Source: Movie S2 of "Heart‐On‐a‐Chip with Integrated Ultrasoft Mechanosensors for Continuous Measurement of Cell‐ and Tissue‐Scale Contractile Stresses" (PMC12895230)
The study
The authors grow small engineered heart tissues from neonatal rat ventricular cardiomyocytes (with some remaining non-muscle cells) in a fibrin/Geltrex hydrogel. Each tissue forms as a strip anchored on two flexible, tilted and tapering silicone (PDMS) pillars, about 1 mm in average diameter, in a chip chamber. They measure mechanics at tissue scale from pillar displacement and locally from soft hydrogel beads embedded in the gel, and compare fibrin concentrations.

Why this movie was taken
It belongs to a set recording tissues with different fibrin concentrations on day 7 of culture. This one is F2.5 (fibrinogen 2.5 mg/mL, the lowest used), with no drug and no external pacing. It is a single-panel bright-field view on the chip, taken with an inverted microscope and a 5x objective; there is no fluorescent marker. The printed scale bar is labelled 250 µm. No clock is printed and the frame rate is not stated.

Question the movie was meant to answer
Do the tissue and its anchoring pillar move on day 7, and if so how far, how often and how regularly?

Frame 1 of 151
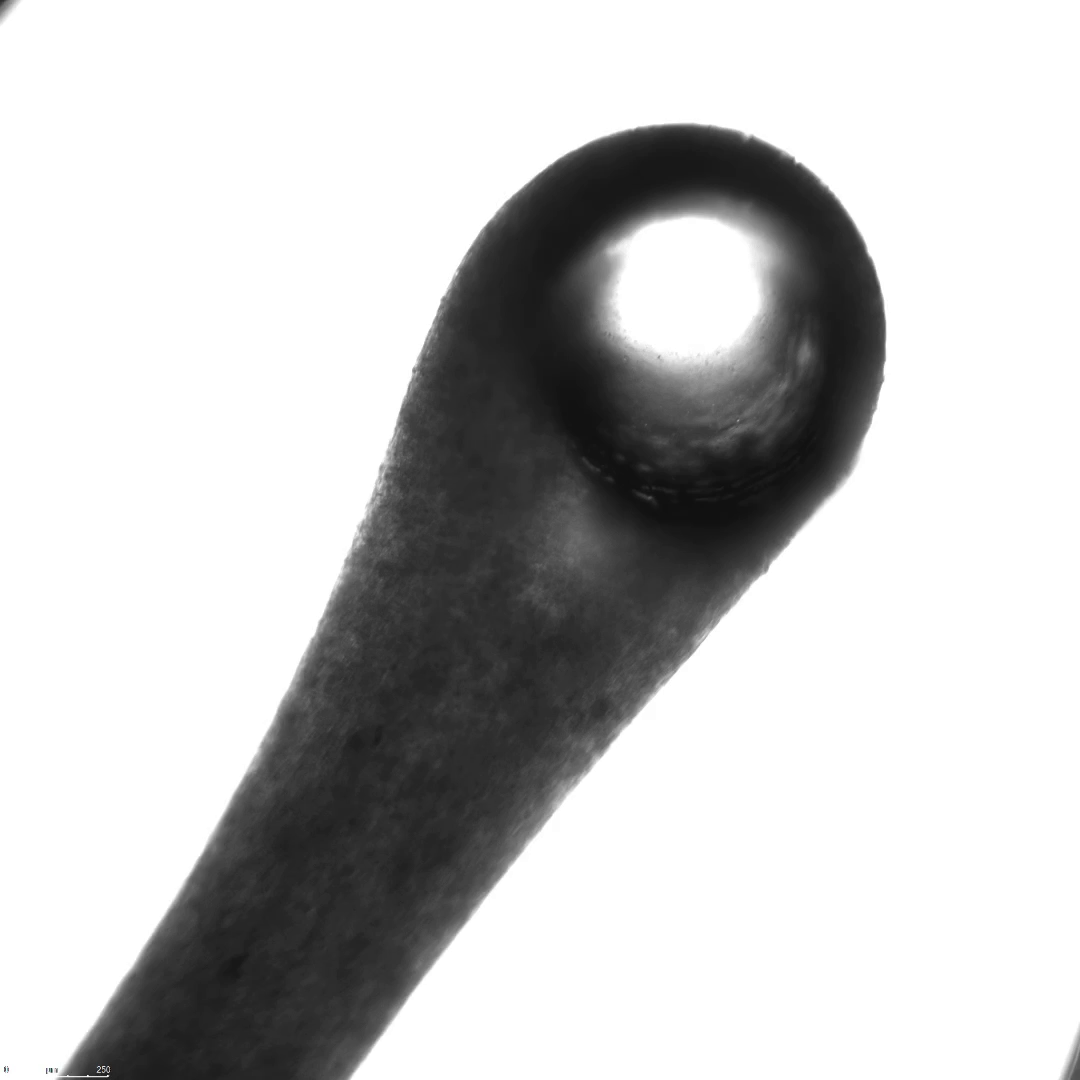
The cardiac tissue has remodelled its soft fibrin gel into a dense, continuous strip that wraps one elastic silicone pillar and runs toward the second, out of view. In such tissues, fibroblast-like cells and cardiomyocytes pull on the fibrin through integrins, compacting it over days and building a steady resting tension. On top of that, each action potential lets calcium enter the cardiomyocytes and triggers more release from their stores. Myosin then shortens the sarcomeres, and gap junctions spread excitation so that many cells can twitch together. The pillar works as a spring: it bends toward the tissue during a twitch and recoils as calcium is cleared.

Here, the smooth, gently inward-curving flanks, the narrowing away from the pillar and the closed collar around it fit a compacted tissue under tension. Its opacity, from absorption and scattering in unlabelled bright field, suggests thick, cell-rich material but cannot tell muscle from non-muscle cells or show sarcomeres.

With no pacing or drug, any beat must come from the tissue's own automaticity, probably from immature cardiomyocytes that depolarise spontaneously. One frame cannot say whether the tissue is relaxed or mid-twitch; the coming frames will test whether it moves the pillar, how far and how regularly.

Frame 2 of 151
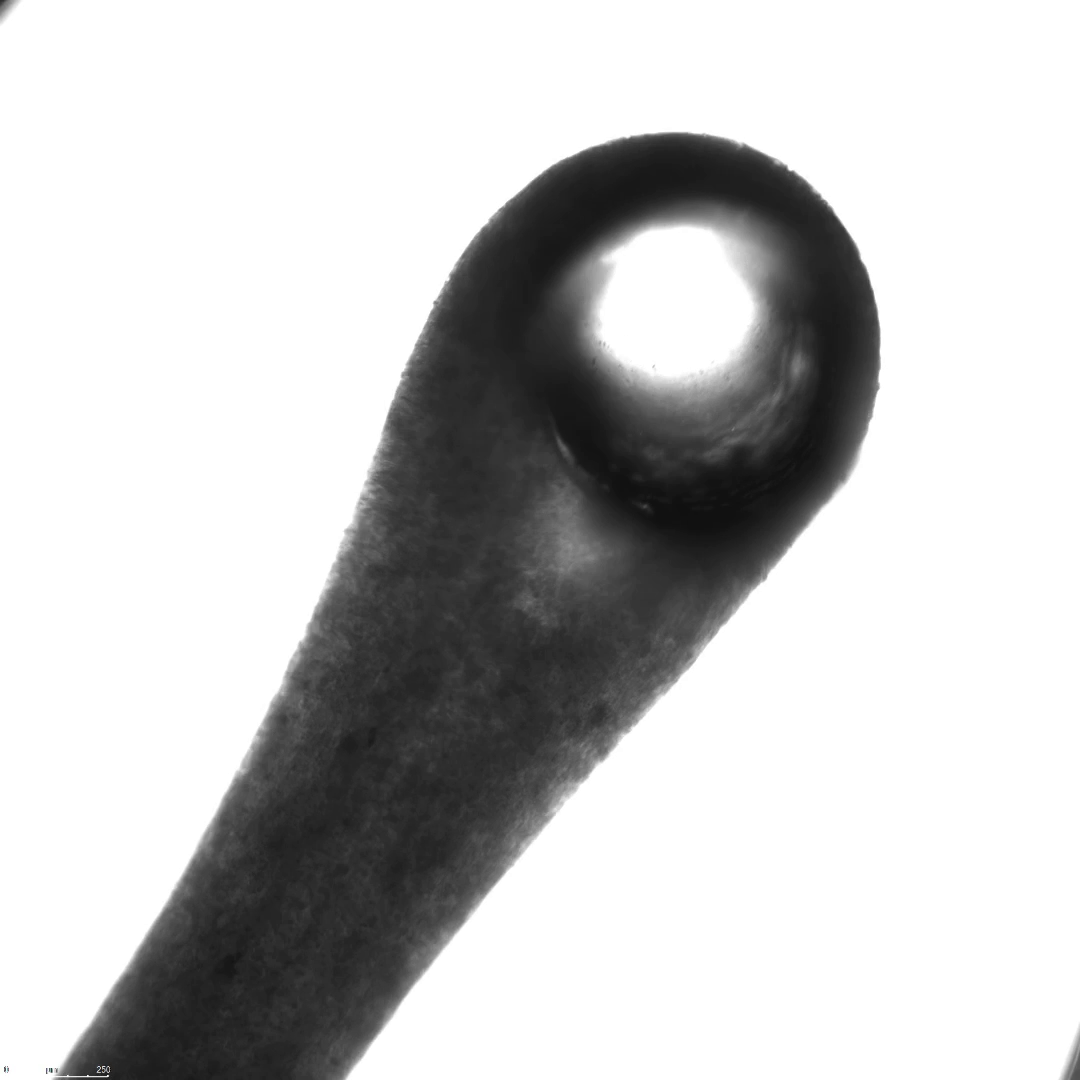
The tissue is contracting and pulling its pillar toward the strip. The collar moves about 25 µm and the pillar's bright opening about 40 µm along the strip's axis, while the chamber walls stay put, which argues against stage drift. Tissue farther down the strip moves only about 10 µm the same way and a similar distance sideways, so the segment next to the pillar is shortening rather than the whole tissue sliding. The strip also swells beside the pillar, about 25 µm on one flank and roughly half that on the other, as nearly incompressible, water-rich muscle should when it shortens.

The opening changes shape and moves about twice as far as the pillar's strip-side wall (about 20 µm), suggesting that the pillar bends or tilts under the load.

A movement this large between adjacent frames is probably a spontaneous twitch, with many coupled cardiomyocytes shortening in near synchrony; fibroblast-driven compaction takes hours to days. Frame 1 was therefore closer to the relaxed state. Recoil of the pillar would confirm a beat, and one step cannot give peak or rate.

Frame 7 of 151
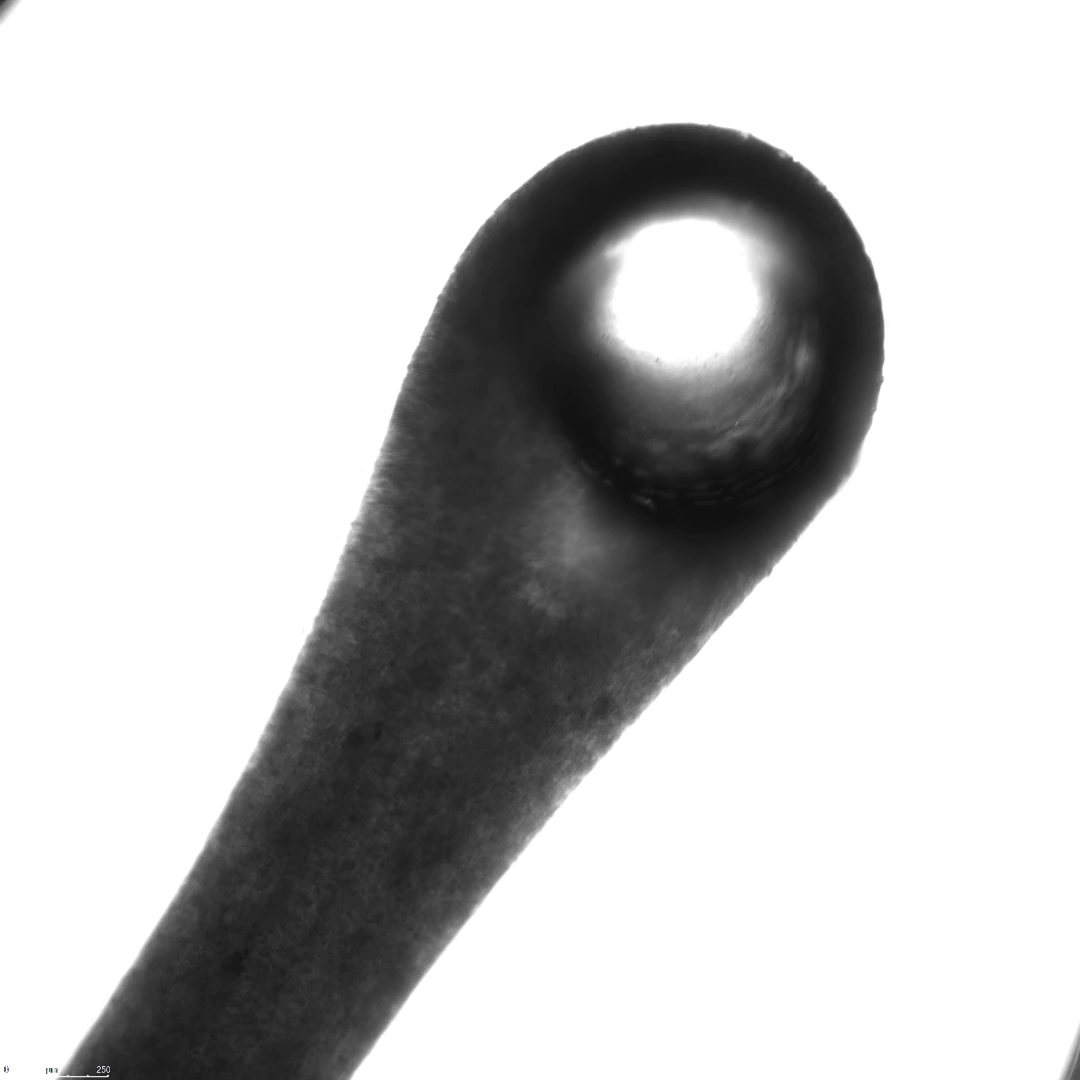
The tissue holds its pull on the pillar, then relaxes as the pillar springs back, which supports reading the first movement as a twitch. At frame 5 the collar is still where it was in frame 2 and the pillar's opening is about 7 µm further in, so the peak lies close to frame 5. By frame 7 the collar has moved about 25 µm and the opening about 35 µm away from the strip, against about 20 µm for the pillar's strip-side wall, consistent with unbending; the chamber walls stay fixed. Underneath, cardiomyocytes are probably returning calcium to their stores through SERCA and expelling some through the sodium–calcium exchanger; myosin detaches, and the bent silicone re-stretches the tissue.

Tissue well down the strip turns back first. It moves about 10 µm toward the pillar between frames 2 and 5, while the collar holds still, so muscle beyond the view is already re-lengthening as the pillar-side segment goes on shortening. During the fast recoil it moves about another 8 µm that way and swings about 10 µm sideways. Whether recoil is complete, and how often this repeats, is still open.

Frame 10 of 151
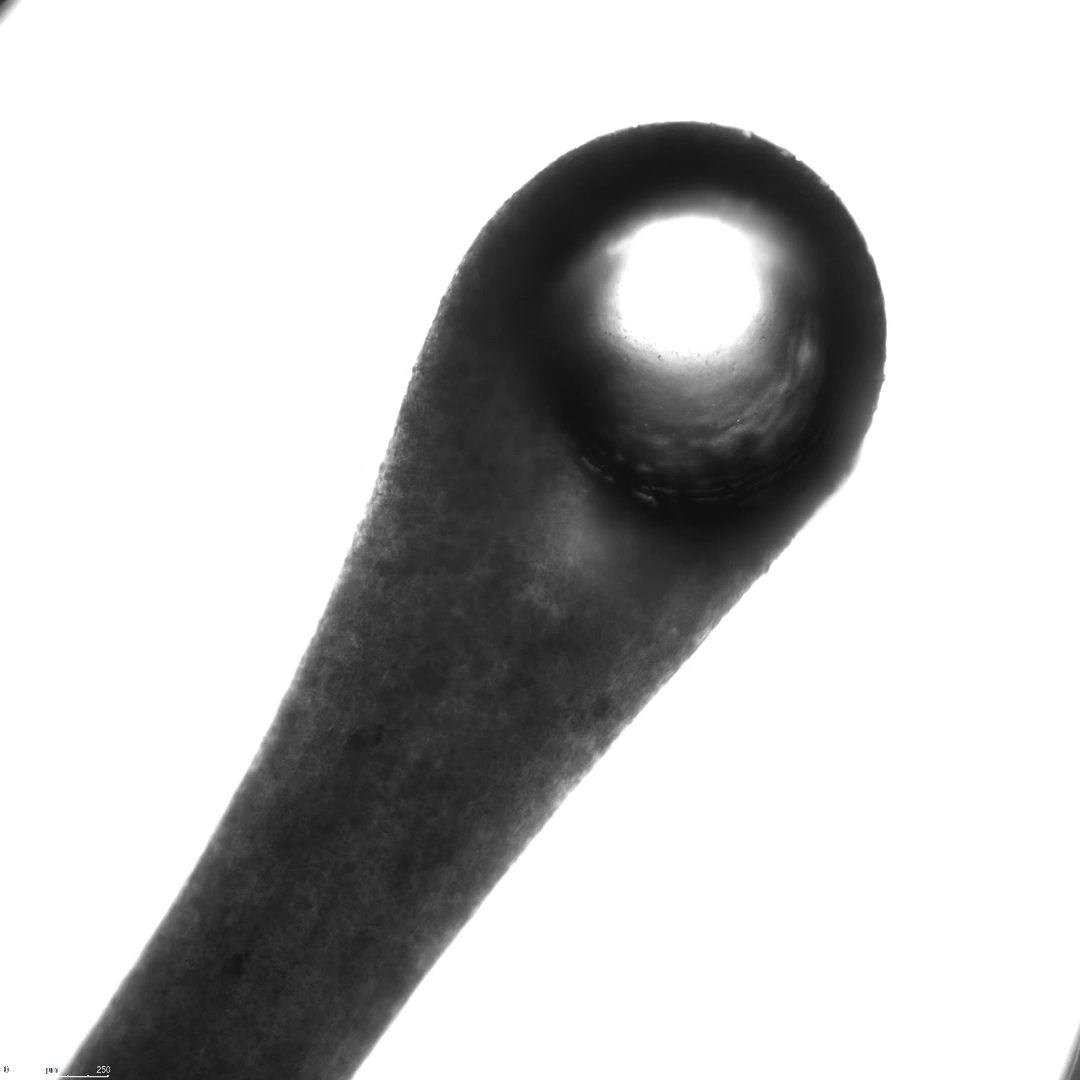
The tissue is in the late, slower part of relaxation, and its pillar has almost finished springing back. The collar moves only about 7 µm further away from the strip, after roughly 25 µm in the step before. The pillar's opening returns about 13 µm and its strip-side wall about 8 µm, as expected if the silicone is still unbending. Tissue texture that was smeared along the flank at frame 7 is now crisp, which also fits slower motion, though a focus change could contribute.

The flanks beside the pillar draw inward, about 15 µm on the side that bulged most and about 8 µm on the other, so the strip slims as it re-lengthens. Landmarks farther down move only a few micrometres, so this last lengthening is mostly near the pillar.

Fast-then-slow recoil is what a loaded spring would produce as few myosin cross-bridges remain and the force on it fades; viscous drag in the cells and fibrin probably slows the end. Rhythm remains untested until another twitch appears.

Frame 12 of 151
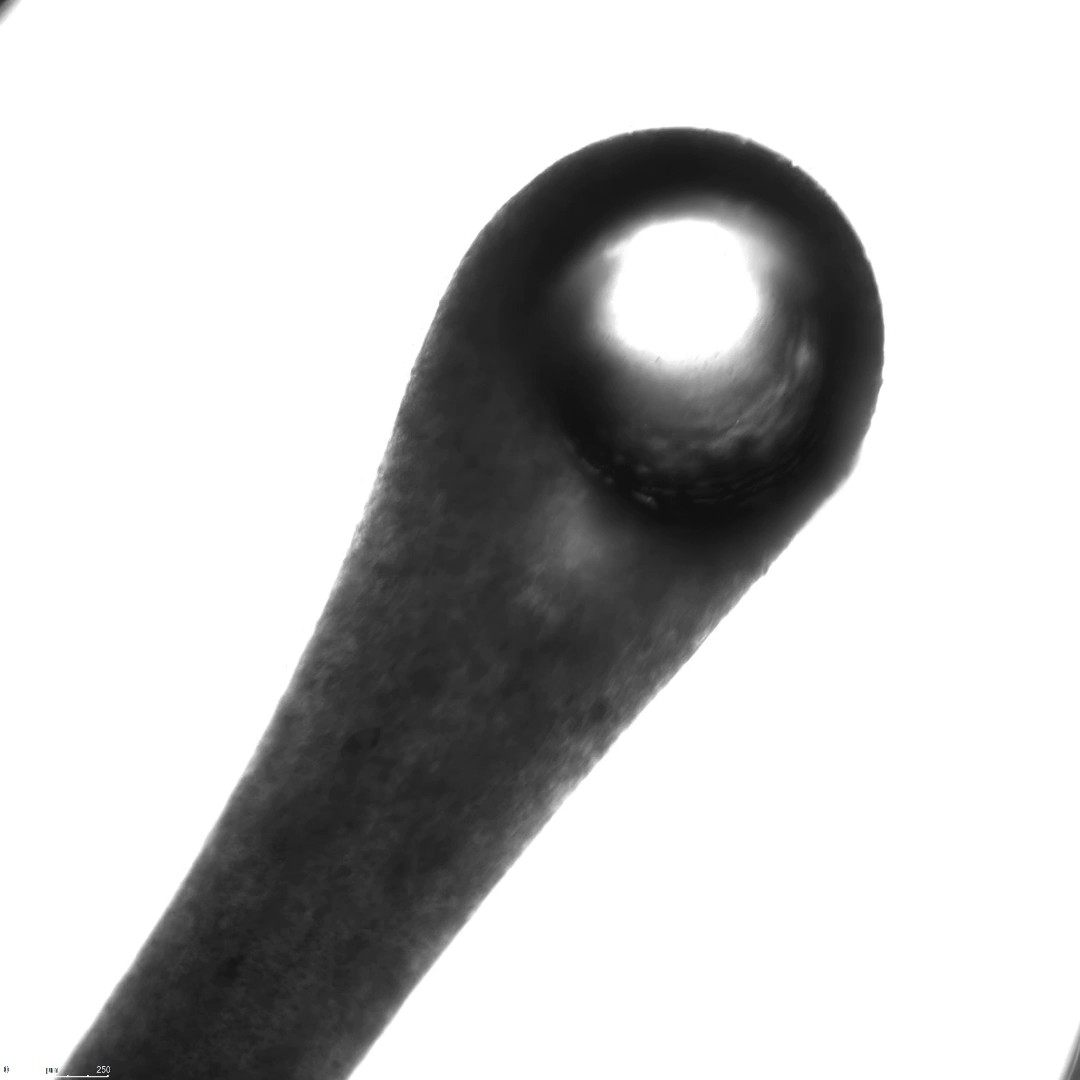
The tissue has stopped relaxing and is contracting again, in the rise of a second spontaneous twitch. Between frames 10 and 12 the collar reverses direction and moves about 15 µm toward the strip, but the pillar's opening moves only about 8 µm and its strip-side wall hardly at all, so the collar tightens before the silicone has bent much. Smeared tissue texture fits fast motion during the exposure. Elastic overshoot after recoil is less likely, since the preceding motion was already slow.

Landmarks well down the strip move about 16 µm away from the pillar, as far as the collar. The visible tissue is therefore being drawn along as a unit, and this early shortening lies mostly beyond the view. Against the rest position at frame 10, the same landmarks were already displaced about 7 µm in frame 1 with the opening still at rest, so the first twitch was just beginning there.

With no pacing, some cardiomyocytes have probably depolarised spontaneously again, with gap junctions spreading excitation and calcium re-engaging myosin. The two onsets are about 10–12 frames apart, leaving little rest between twitches; one interval cannot show regularity or give a rate in seconds.

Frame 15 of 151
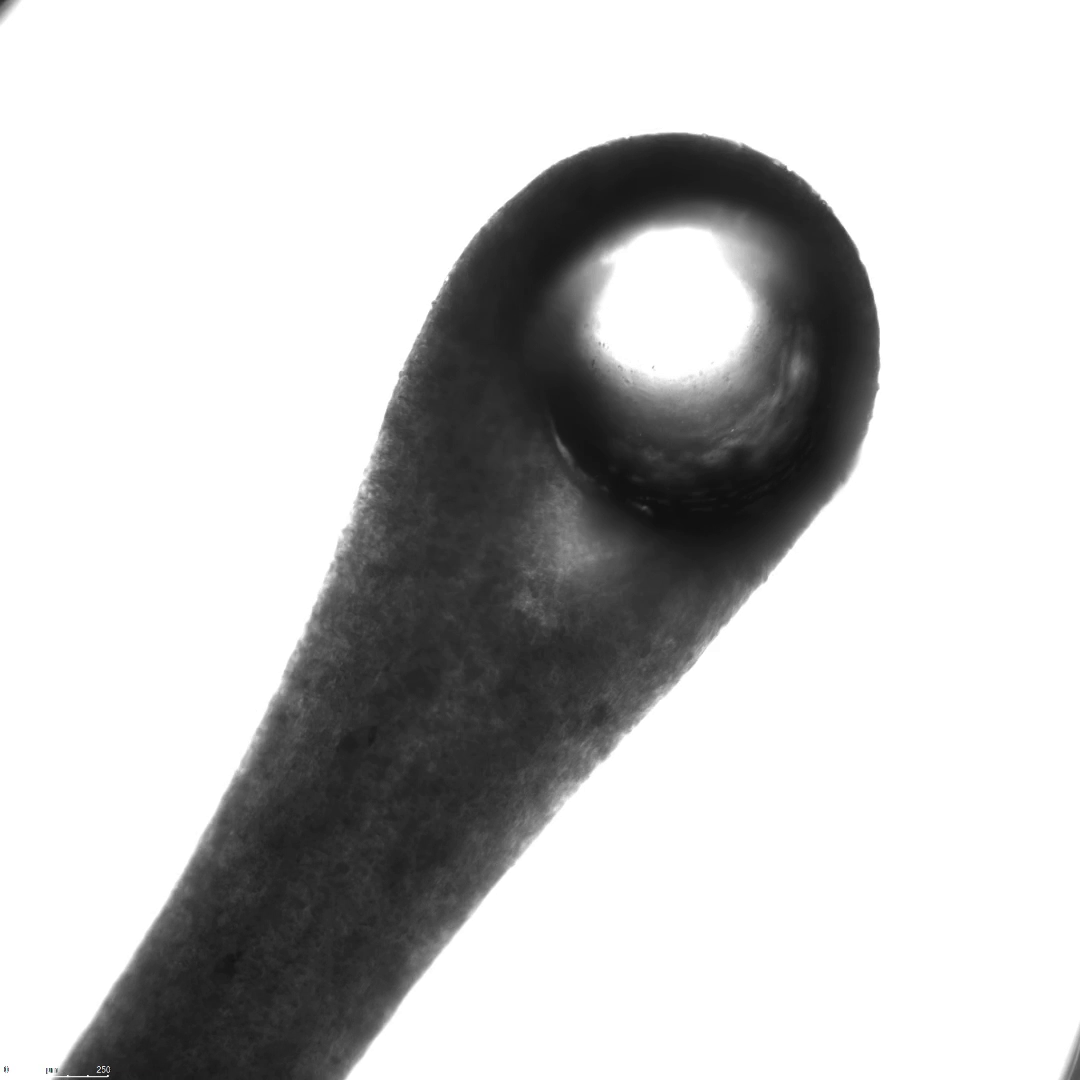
The tissue has carried its second contraction further and is probably near peak, which confirms frame 12 as the rise of a second twitch. The collar moves about another 18 µm toward the strip and the pillar's opening about 40 µm, while the chamber walls stay put. The pillar's strip-side wall moves only about 20 µm, so the silicone is now bending strongly and storing elastic energy for the recoil. Cell-scale texture, smeared at frame 12, is sharp again, fitting slow motion as myosin force approaches balance with the pillar's resistance; the exact peak could lie between these frames.

The flank that bulged most in the first twitch swells outward about 30 µm, the opposite one about half as much, and mid-strip landmarks shift about 10 µm sideways toward the more bulging side. Farther down, both edges swing that way, so the strip is displaced bodily there as well as widening beside the pillar. Muscle density or alignment probably differs across the tissue. The opening itself moves straight along the strip's axis, which argues against sideways bending of the pillar as the cause. Unlike the early rise, this later shortening lies between mid-strip and the pillar, since tissue farther down no longer moves away.

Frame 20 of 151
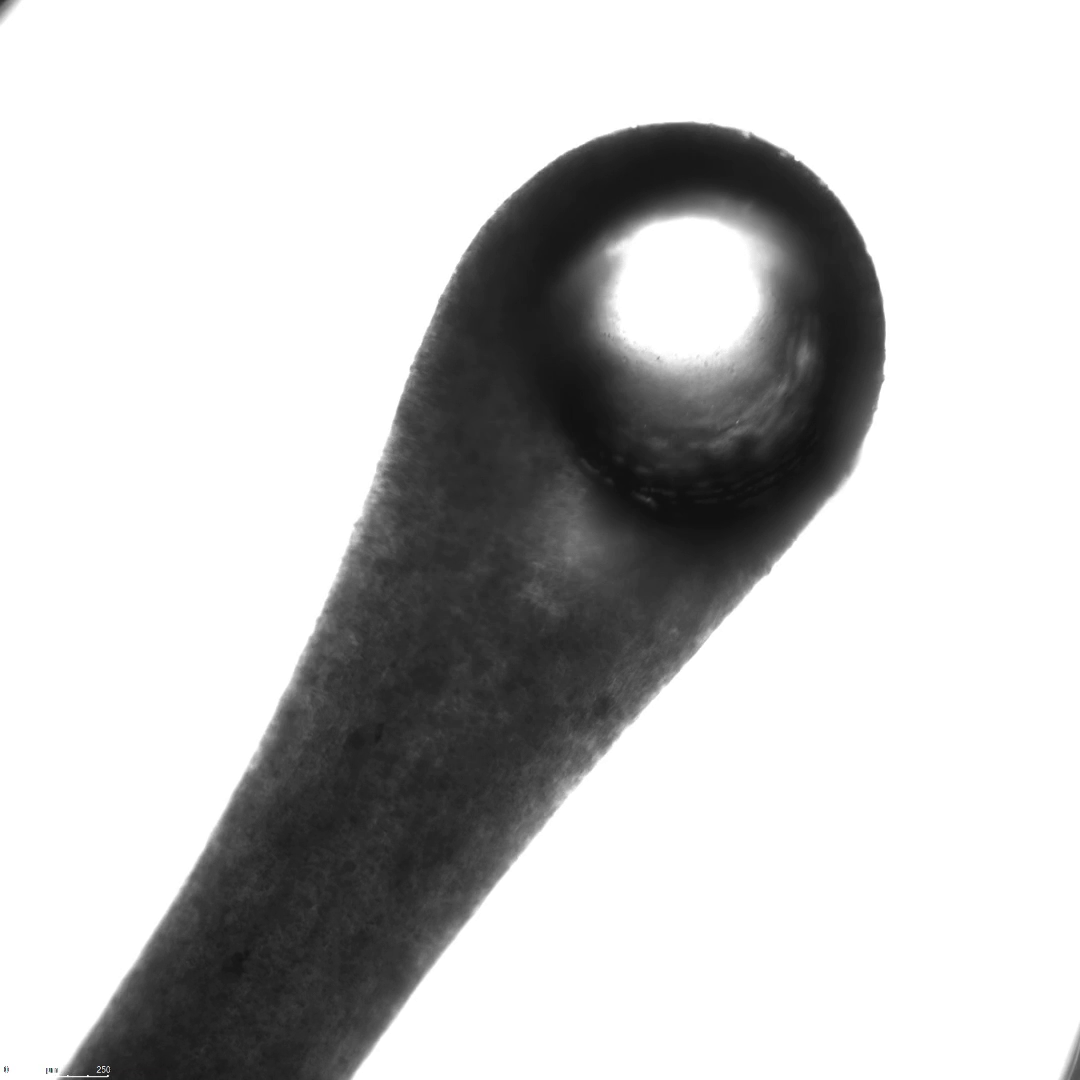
The tissue is relaxing from its second twitch and the pillar is springing back, so contraction and recoil have now been seen twice without pacing. Relaxation begins away from the pillar. By frame 17 tissue well down the strip has moved about 14 µm back toward it, but the collar only about 9 µm and the pillar's opening about 6 µm, putting the peak pull near frame 15. By frame 20 the collar has moved about 20 µm more and the opening about 35 µm more. Falling calcium is probably letting cross-bridge detachment outpace reattachment, so the silicone's stored elastic energy can re-stretch the muscle.

Over the interval, the opening returns about 40 µm but the pillar's strip-side wall only about 20 µm, as expected for unbending. The flank that bulged most draws in by roughly 25 µm, the opposite one by about half that, and mid-strip landmarks follow sideways. Texture along that flank is still slightly streaked, so the pillar-side muscle has not quite settled. This reversal supports uneven shortening across the strip.

The second recoil comes about 10–15 frames after the first, compatible with the onset interval, but two beats cannot establish regularity.

